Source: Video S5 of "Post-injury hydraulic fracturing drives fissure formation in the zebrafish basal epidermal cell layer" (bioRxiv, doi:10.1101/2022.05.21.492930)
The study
The authors tear the tailfin of living, anaesthetised zebrafish larvae, 3 days post-fertilisation, with a glass needle, making two full-thickness cuts, and film the two-layered epidermis (superficial and basal layers) as it responds. Larvae normally live in fresh water far more dilute than their interstitial fluid.

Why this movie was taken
It compares wounding in two external media. Left panel, "hypotonic": control larva in standard E3 medium. Right panel, "isotonic": a different larva in E3 with 270 mM sorbitol, before and during imaging, to match internal osmolarity. Both express cytoplasmic mCherry in basal epidermal cells (TgBAC(ΔNp63:Gal4); Tg(UAS:mCherry)), shown in grey as a marker of cell volume. Each frame is a maximum-intensity projection of a spinning-disk confocal stack, every 30 s; the printed clock (mpw, minutes post-wound) runs from 0.0 to 44.5. Scale bar 50 µm. The cuts open towards the right of each panel.

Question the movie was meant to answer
Does the osmolarity of the external medium affect how the basal cell layer looks and behaves after a wound, and if so, where and when?

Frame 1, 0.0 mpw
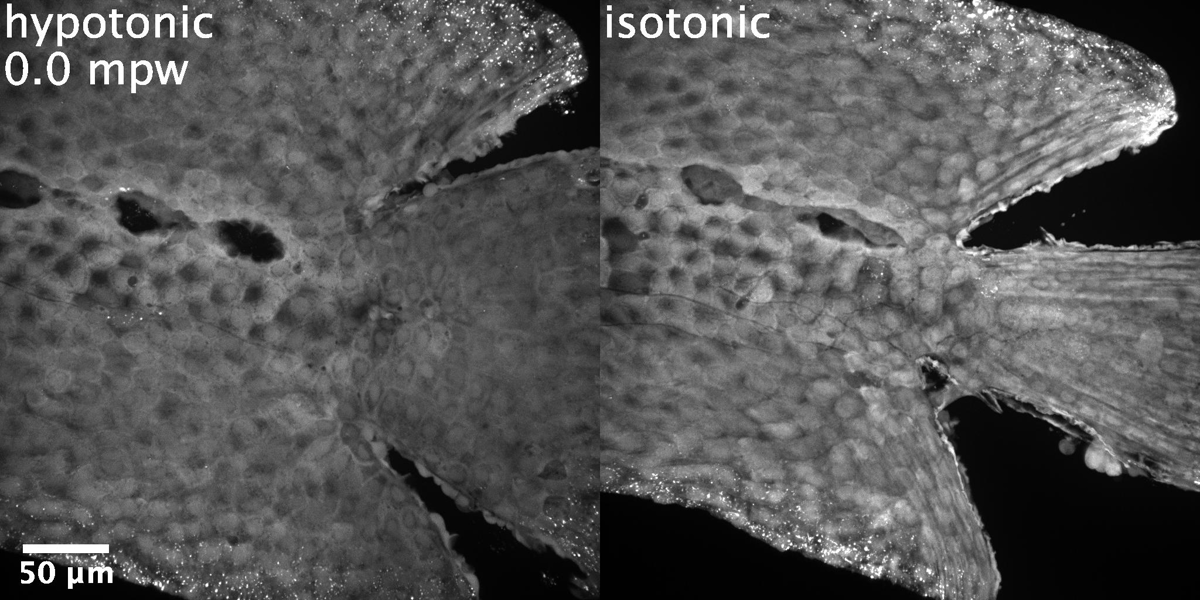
The larval tailfin is wrapped in a two-layered skin: superficial cells face the water and seal it out with tight junctions, while basal cells beneath them rest on the basement membrane. This barrier lets interstitial fluid stay far saltier than fresh water. A full-thickness tear breaks it, so in E3 the external medium can dilute the fluid around basal cells and drive water into them. In earlier zebrafish work, osmotic shock was an early wound cue for rapid basal cell migration, but loss of sodium chloride acted as a second, osmolarity-independent cue, and isosmotic sorbitol slowed migration without abolishing it (PMC7721437). Sorbitol removes most of the osmotic gradient but leaves the mechanical injury and the low-salt medium, so the comparison isolates the osmotic part only.

At the start, both larvae have two open cuts flanking a central tongue of fin. Basal cells still form a largely continuous sheet, with mCherry outlining packed, polygonal or rounded cells away from the cuts. In the isotonic larva, tissue along the cuts is drawn into streaks parallel to the flaps, probably from tearing and the fin's fibrous supports, and rounded mCherry-positive bodies, probably damaged or detached cells, cling to one margin. The hypotonic larva's central tongue is dimmer and smoother, possibly reflecting early dilution or spreading, but expression, tissue thickness and wound geometry also differ between fish. One frame cannot show migration or swelling; each larva's later change is the better test.

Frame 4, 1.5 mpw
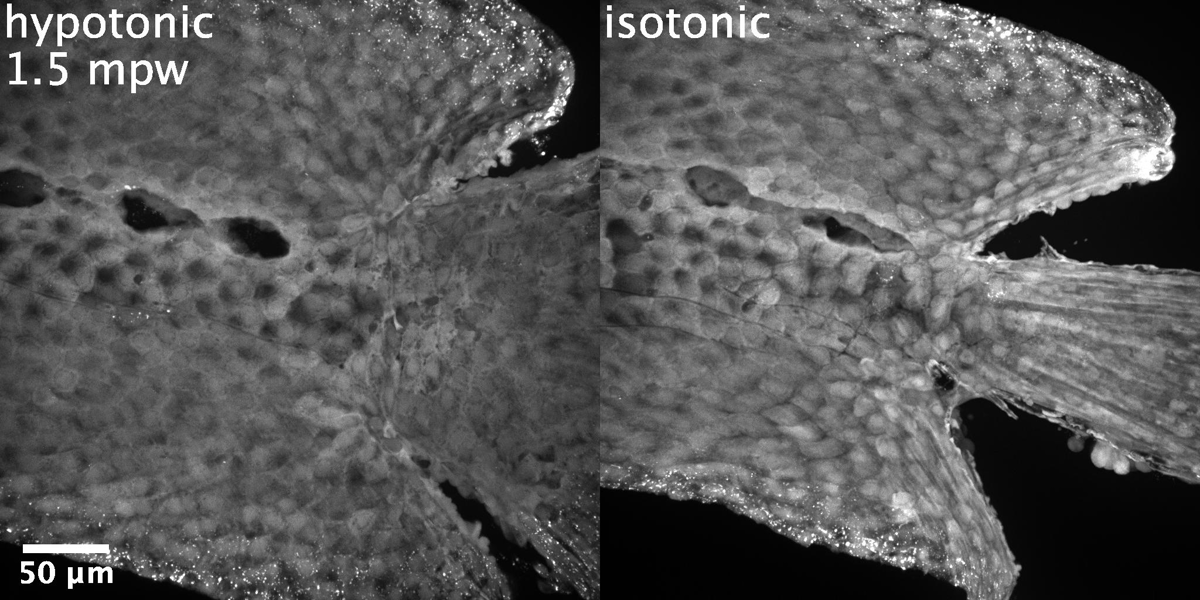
The hypotonic larva's basal layer is already converging on the wound. Basal cells around both cut apices have become elongated and point toward them, and tissue there has moved about 13 µm toward the wound while tissue deep in the fin moved only about 3 µm. The inner ends of both cuts pinch shut over roughly 25–30 µm. This fits rapid basal cell migration in response to injury in dilute medium, probably through actin-driven protrusion, but elastic recoil or contraction of the torn tissue could contribute. At the base of the central tongue the layer is also starting to open: a few small, dark, angular pits appear between cells from about 1.0 mpw, so contacts are probably giving way there while the sheet is still moving. Swelling cannot be judged from mCherry brightness here.

The isotonic larva also moves: its upper flap bends inward by about 16 µm, basal cells bulge along the margin, and its tip compacts into a bright knot, probably by curling, since projection sums no volume but stacks folded tissue in outline. Cells by its lower apex shift about 8 µm toward the wound. Its cuts remain open and most basal cells away from them keep their rounded shapes. Mechanical injury alone therefore deforms the flaps, whereas faster, coordinated convergence is clearer in E3.

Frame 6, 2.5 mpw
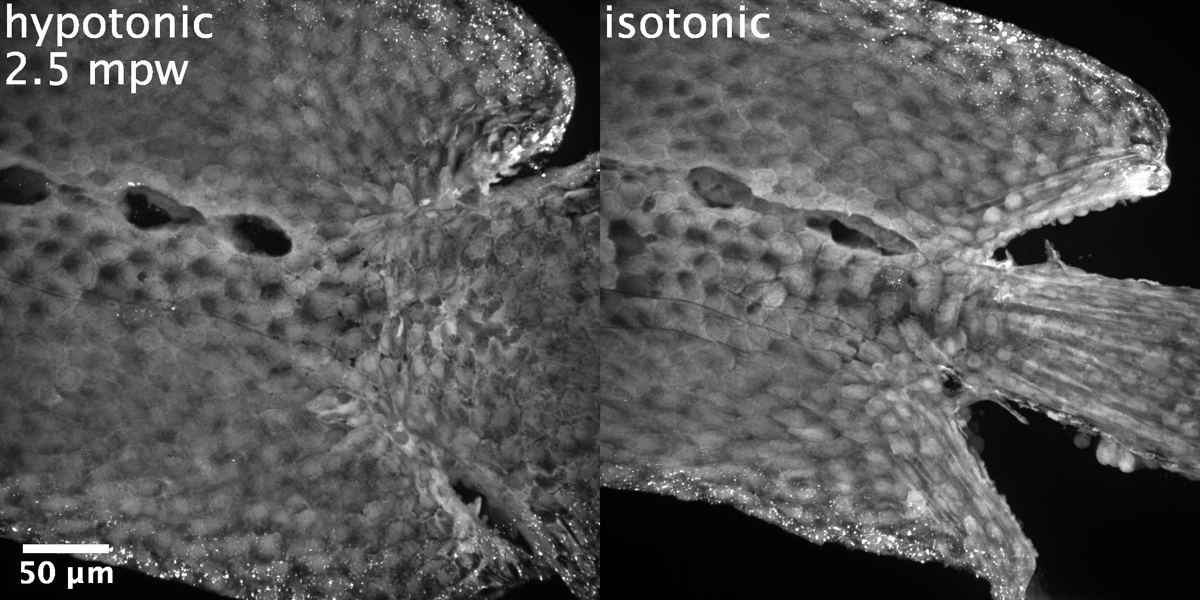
The hypotonic larva's basal layer is losing its continuity beside the wound. Within a minute, the smooth central tongue breaks into distinct, angular mCherry-positive cells separated by dark gaps: the first pits at its base spread and deepen, and gaps then appear farther out. Similar clefts open between elongated cells around the upper cut, and cells bunch up along the lower flap, while basal cells farther into the fin stay packed. Basal cells are probably pulling apart from their neighbours, with water entering through the breach and widening the spaces between them. Contraction or migratory stretching could also open gaps, and a dark gap might instead be a thinned cell. The cut margins keep approaching as this happens: the lower cut narrows to a slit and the upper shortens further, so the sheet comes apart while it is still being drawn toward the wound.

The isotonic larva shows no comparable break-up: its tongue keeps its streaks, and its upper flap swings slowly toward the tongue, narrowing that cut. Movement alone therefore does not fragment the layer, which favours an osmotic contribution in E3, though wound geometry differs.

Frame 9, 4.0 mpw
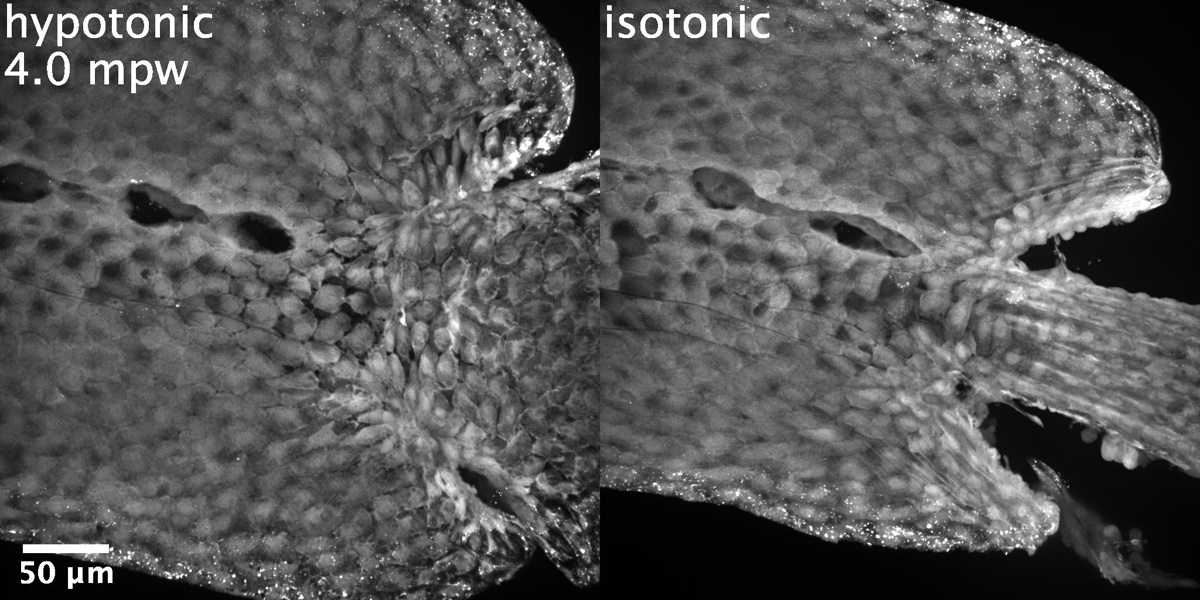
The break-up of the hypotonic larva's basal layer is now spreading away from the wound. Between the two cut apices, cells that were packed at 2.5 mpw first show fine dark clefts, which then widen until many cells sit as separate, smooth-edged ovals. The elongated cells of the upper flap are parting too. Because the clefts run right around individual cells, widened intercellular spaces now look likelier than thinned cells. Fluid is probably entering at the breach and moving between basal cells as they round up and lose contact, although pulling by cells migrating ahead could also open the sheet from the wound backward. Farther into the fin, cells remain packed.

The isotonic larva's lower flap shortens markedly, its tip drawing back toward the fin, probably by elastic recoil or tissue contraction. As the flap shortens, plumper cells emerge among its streaks, suggesting that stretched cells are relaxing. Its basal layer stays cohesive, so even large deformation does not by itself open comparable gaps.

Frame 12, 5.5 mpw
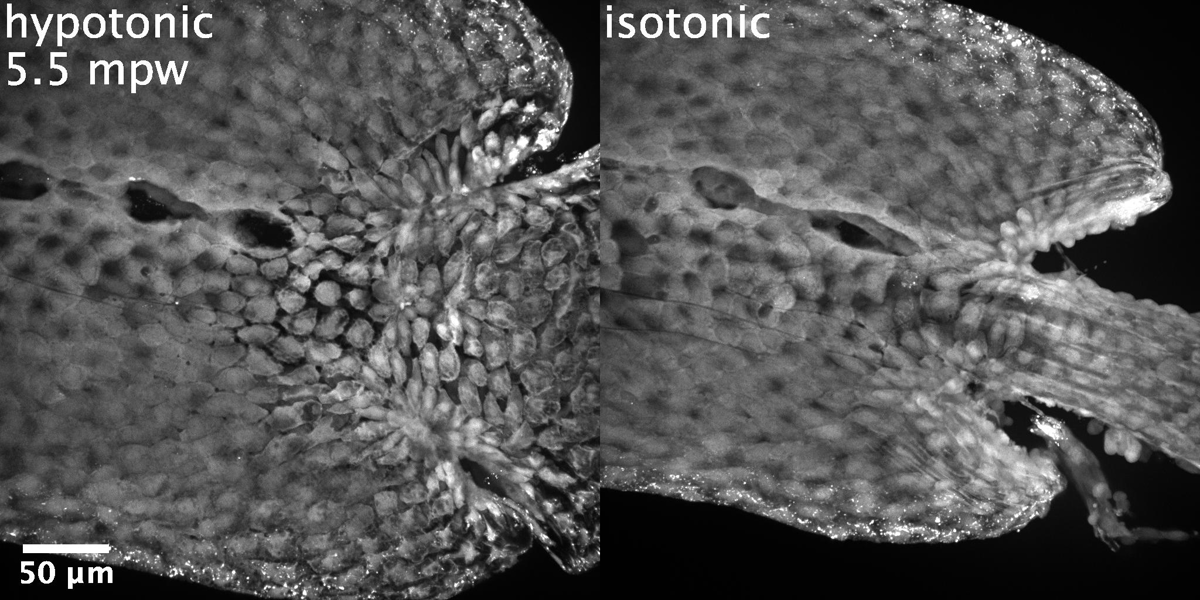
The hypotonic larva's basal cells keep losing contact, and the zone of separation moves roughly another 20–30 µm into the fin, a few cell rows in 1.5 minutes. Between the cut apices, existing gaps widen while the cells within them round up and mostly stay in place. That argues against forward pulling as the sole cause and suits interstitial fluid prying contacts apart, or cells retracting their edges, perhaps both. Nearer the cuts, cells stay spindle-shaped and radiate from the apices, so tension or migration probably shapes them there. Tongue cells that looked angular now show fuller, rounder outlines. This could reflect swelling or rounding, which projected mCherry cannot separate. More distant cells remain packed, consistent with a signal spreading from the breach.

In the isotonic larva, the lower flap becomes blunter and rounded cells bulge from its margin, while a loose tissue strip drifts into the cut. Fine dark seams outline a few cells at the tongue's base, possibly folds or slight separation, but no wide gaps open or spread.

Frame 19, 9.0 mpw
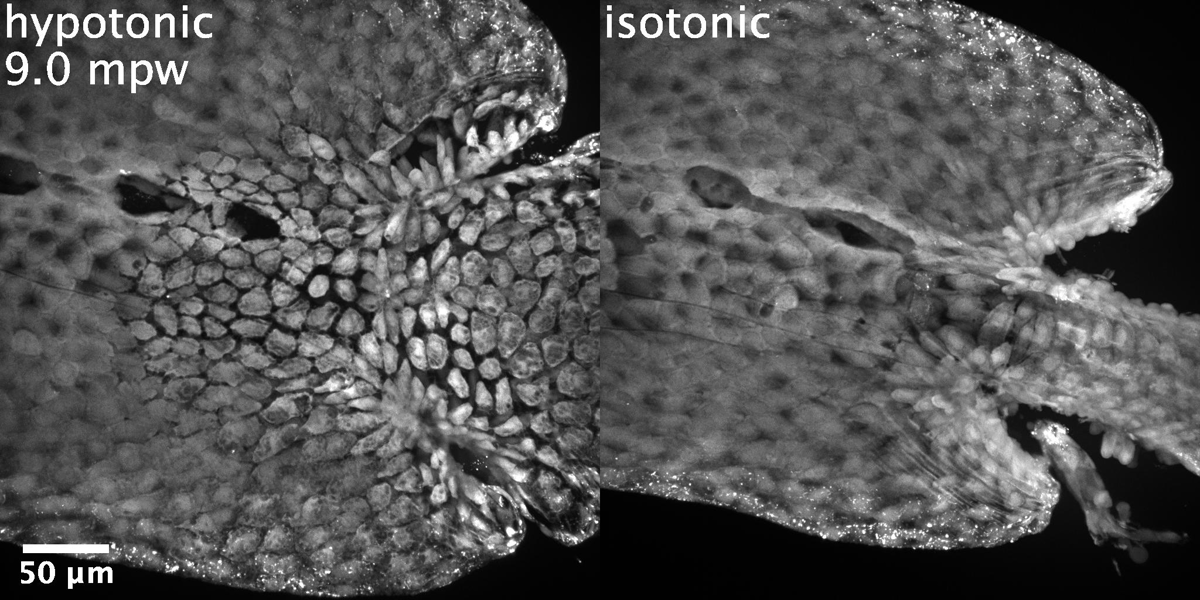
The hypotonic larva's basal layer keeps coming apart deeper into the fin, with the front advancing roughly 50 µm in 3.5 minutes. Cells at the front first gain fine dark outlines, while those behind it are already islands in wide gaps, so each row repeats the same sequence later. The front runs farthest along the fin's midline, and flap cells away from the cuts stay packed. Most cells hold position while their outlines shrink, which fits edge retraction or rounding into a taller shape as fluid fills the spaces, but could also include volume loss after swelling. Free diffusion of small solutes should cover this distance faster, so the pace is probably set by fluid opening resistant junctions or by a relayed, perhaps contractile, cell response.

Convergence has now ended, and the wound itself is loosening. The nearly closed lower cut parts again, and at the root of the upper flap a cell-free pocket opens from about 7.5 mpw, crossed by strap-like basal cells. As neighbours separate, the remaining attachments there probably carry the load. One cell between the apices rounds into a compact, bright ball, more completely than its neighbours.

In the isotonic larva, basal cells elongate radially around the lower cut apex, and the tongue's streaks give way to plumper cells. Wound-directed shape change therefore does not require strong hypotonicity. Dark seams deepen at the tongue's base but stay local.

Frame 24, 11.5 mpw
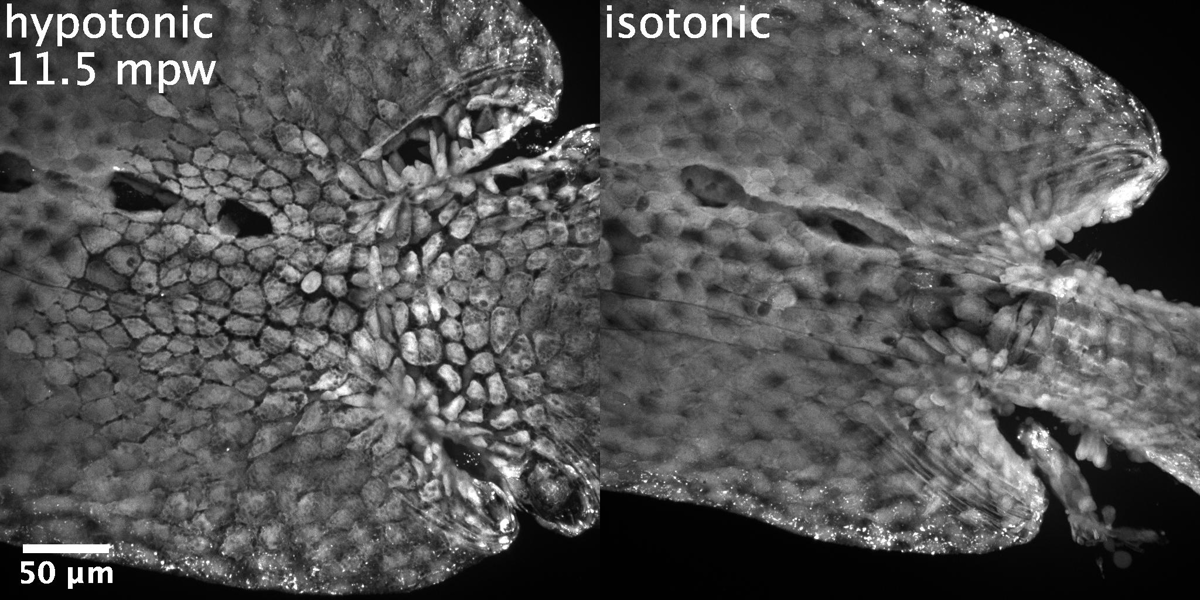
The hypotonic larva's basal layer has begun to recover behind the separation front, so the loss of contact now looks like a travelling wave that can reverse. Recovery leads in the outer tongue, where the widest gaps have almost gone. Between the cut apices it is only starting: islands broaden and the widest gaps shrink by about a third, but seams still surround the cells. Cells re-approach largely in place, so the gaps are probably closing by re-spreading or volume gain as interstitial fluid drains or is absorbed, rather than by migration from elsewhere. mCherry outlines cannot tell these apart. This reversal argues against permanent damage or widespread cell death. Clearer gaps remain at the tongue's base, and the pocket at the upper flap's root is still growing. Small, round, mCherry-free spots now dot some cells by the wound, probably vesicles excluding cytoplasm. Meanwhile the front moves roughly another 40 µm along the midline, where previously packed cells gain dark outlines.

The isotonic larva changes little. Its basal cells stay cohesive and the local seams at the tongue's base neither spread nor clearly close, so E3 alone shows this open-then-close sequence.

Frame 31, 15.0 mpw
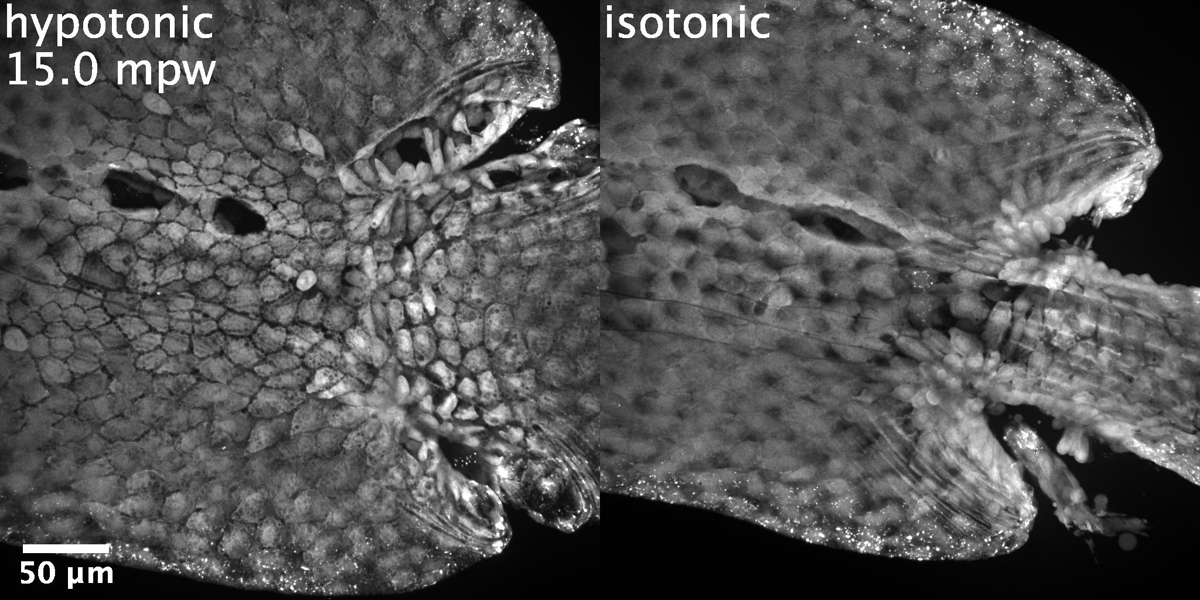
The hypotonic larva's basal layer is now mostly knitting back together, and the separation wave is weakening as it travels. Between the cut apices and along the midline, wide gaps shrink to fine seams around broad polygonal cells. Deeper in the fin, cells gain dark outlines but do not become the widely spaced islands seen nearer the wound, so whatever drives separation is probably running down with distance, through dilution, drainage, weaker contraction or partial resealing of the breach. The front passes out of view at about 12.5–13 mpw, so how far it finally reaches is unknown.

Recovery does not simply repeat the order of opening. The outer tongue regains a nearly continuous sheet, while the tongue's base, which opened first, still has rounded cells with clear gaps. Its position between both cuts may prolong water entry or tension, so a fixed-duration response in each cell seems less likely. The pocket at the upper flap's root is near its widest, about 150 µm², even as contacts reform around it.

In the isotonic larva, elongated cells stay fanned around the lower apex. The slits at the tongue's base persist, and a few new ones open among cells farther along the tongue. They do not advance into the fin, so they are probably mechanical, unlike the travelling wave in E3.

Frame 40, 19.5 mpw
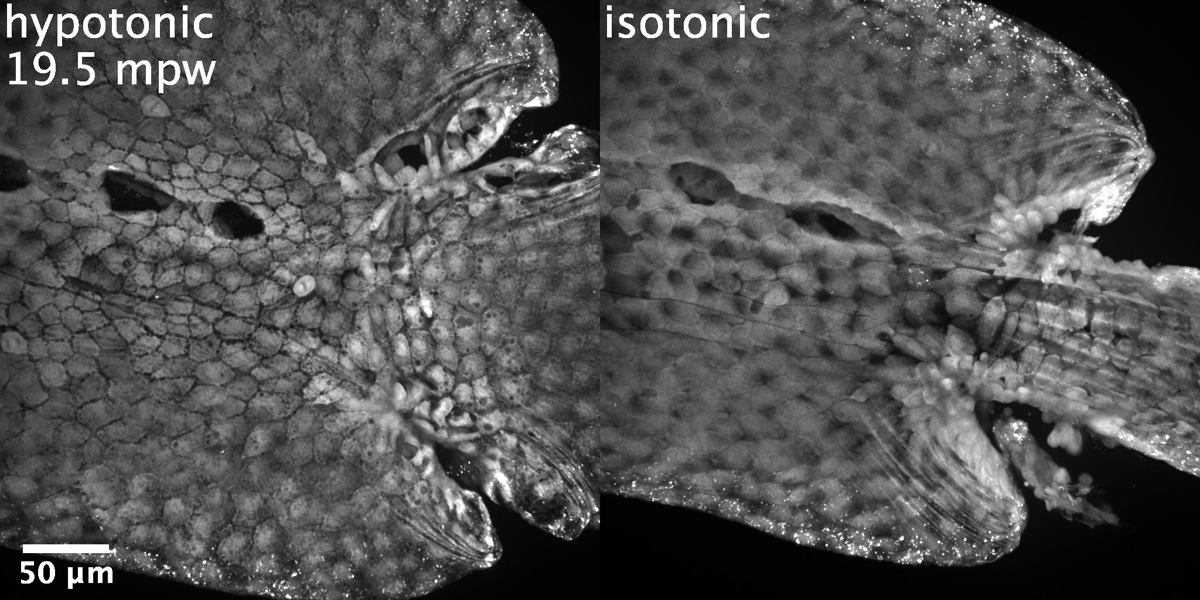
The hypotonic larva's basal layer now regains contact at the base of the tongue, the place that opened first and closed late. Rounded cells that still had clear gaps at 15.0 mpw are broader and set more closely by 19.5 mpw, while the outer tongue stays nearly continuous. Closure takes several minutes, slower than the recovery of the outer tongue. Cells close largely in place, so they are probably re-spreading or regaining volume as fluid leaves, though mCherry outlines cannot separate these. As they spread, round vesicles excluding mCherry stand out inside them, and in one cell a lobed group reaches about 8 µm across. In another larva of this study, similar vesicles in fissured basal cells carry an early-endosome marker, so these cells may be swallowing fluid. Along the midline and deeper in the fin, fine, ragged seams persist and no new band of wide gaps forms. The front has left the field, so its decline cannot be followed further.

In the isotonic larva, a few narrow slits sharpen along the tongue, one opening near 18.0 mpw and narrowing slightly by 19.5. Such small, local separations, probably from mechanical strain or residual osmotic imbalance, can occur without a travelling wave. Its upper flap, tethered to the tongue by a thin strand, is swinging toward it.

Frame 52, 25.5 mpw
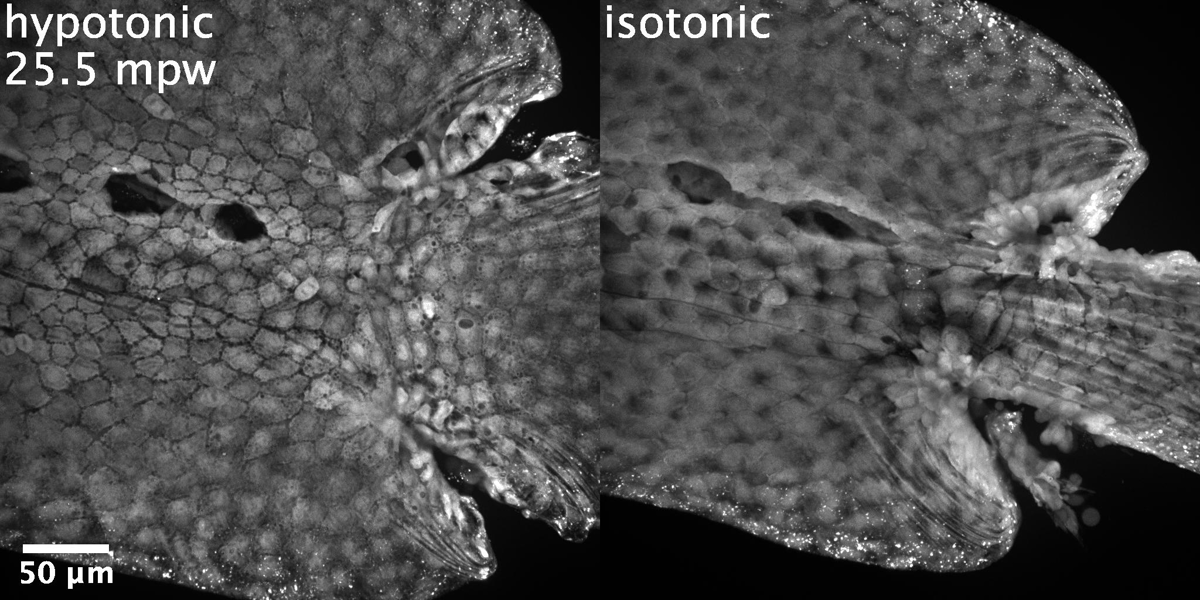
The hypotonic larva's basal layer is now in slow recovery. Around the base of the tongue, cells settle into a nearly continuous sheet in which most remaining dark spots are round vesicles within cells; in one cell a lobed cluster has become a single oval, probably by fusion. The pocket at the upper flap's root shrinks from about 100 to 45 µm² as cells close in around it. Seams also thin in parts of the fin farther from the wound, but outlines along the midline stay distinct, so contacts there recover more slowly or fluid lingers. The bright cell that rounded up between the apices has not re-spread like its neighbours: it elongates, and dark bars cross its middle at about 24.5–25.5 mpw, probably condensed chromosomes of a cell in mitosis. No second wave starts within view.

In the isotonic larva, slits among the tongue's cells mostly close or blur, while the lengthwise streaks become clearer. The cells are probably spreading thinner over the fin's fibrous supports, so its local separations are reversible too. The upper flap's tip swings onto the tongue and makes contact by about 24.5 mpw, enclosing a small gap at the flap's root. Pale, rounded bodies appear and enlarge beside the loose tissue strip, probably blebs from damaged cells.

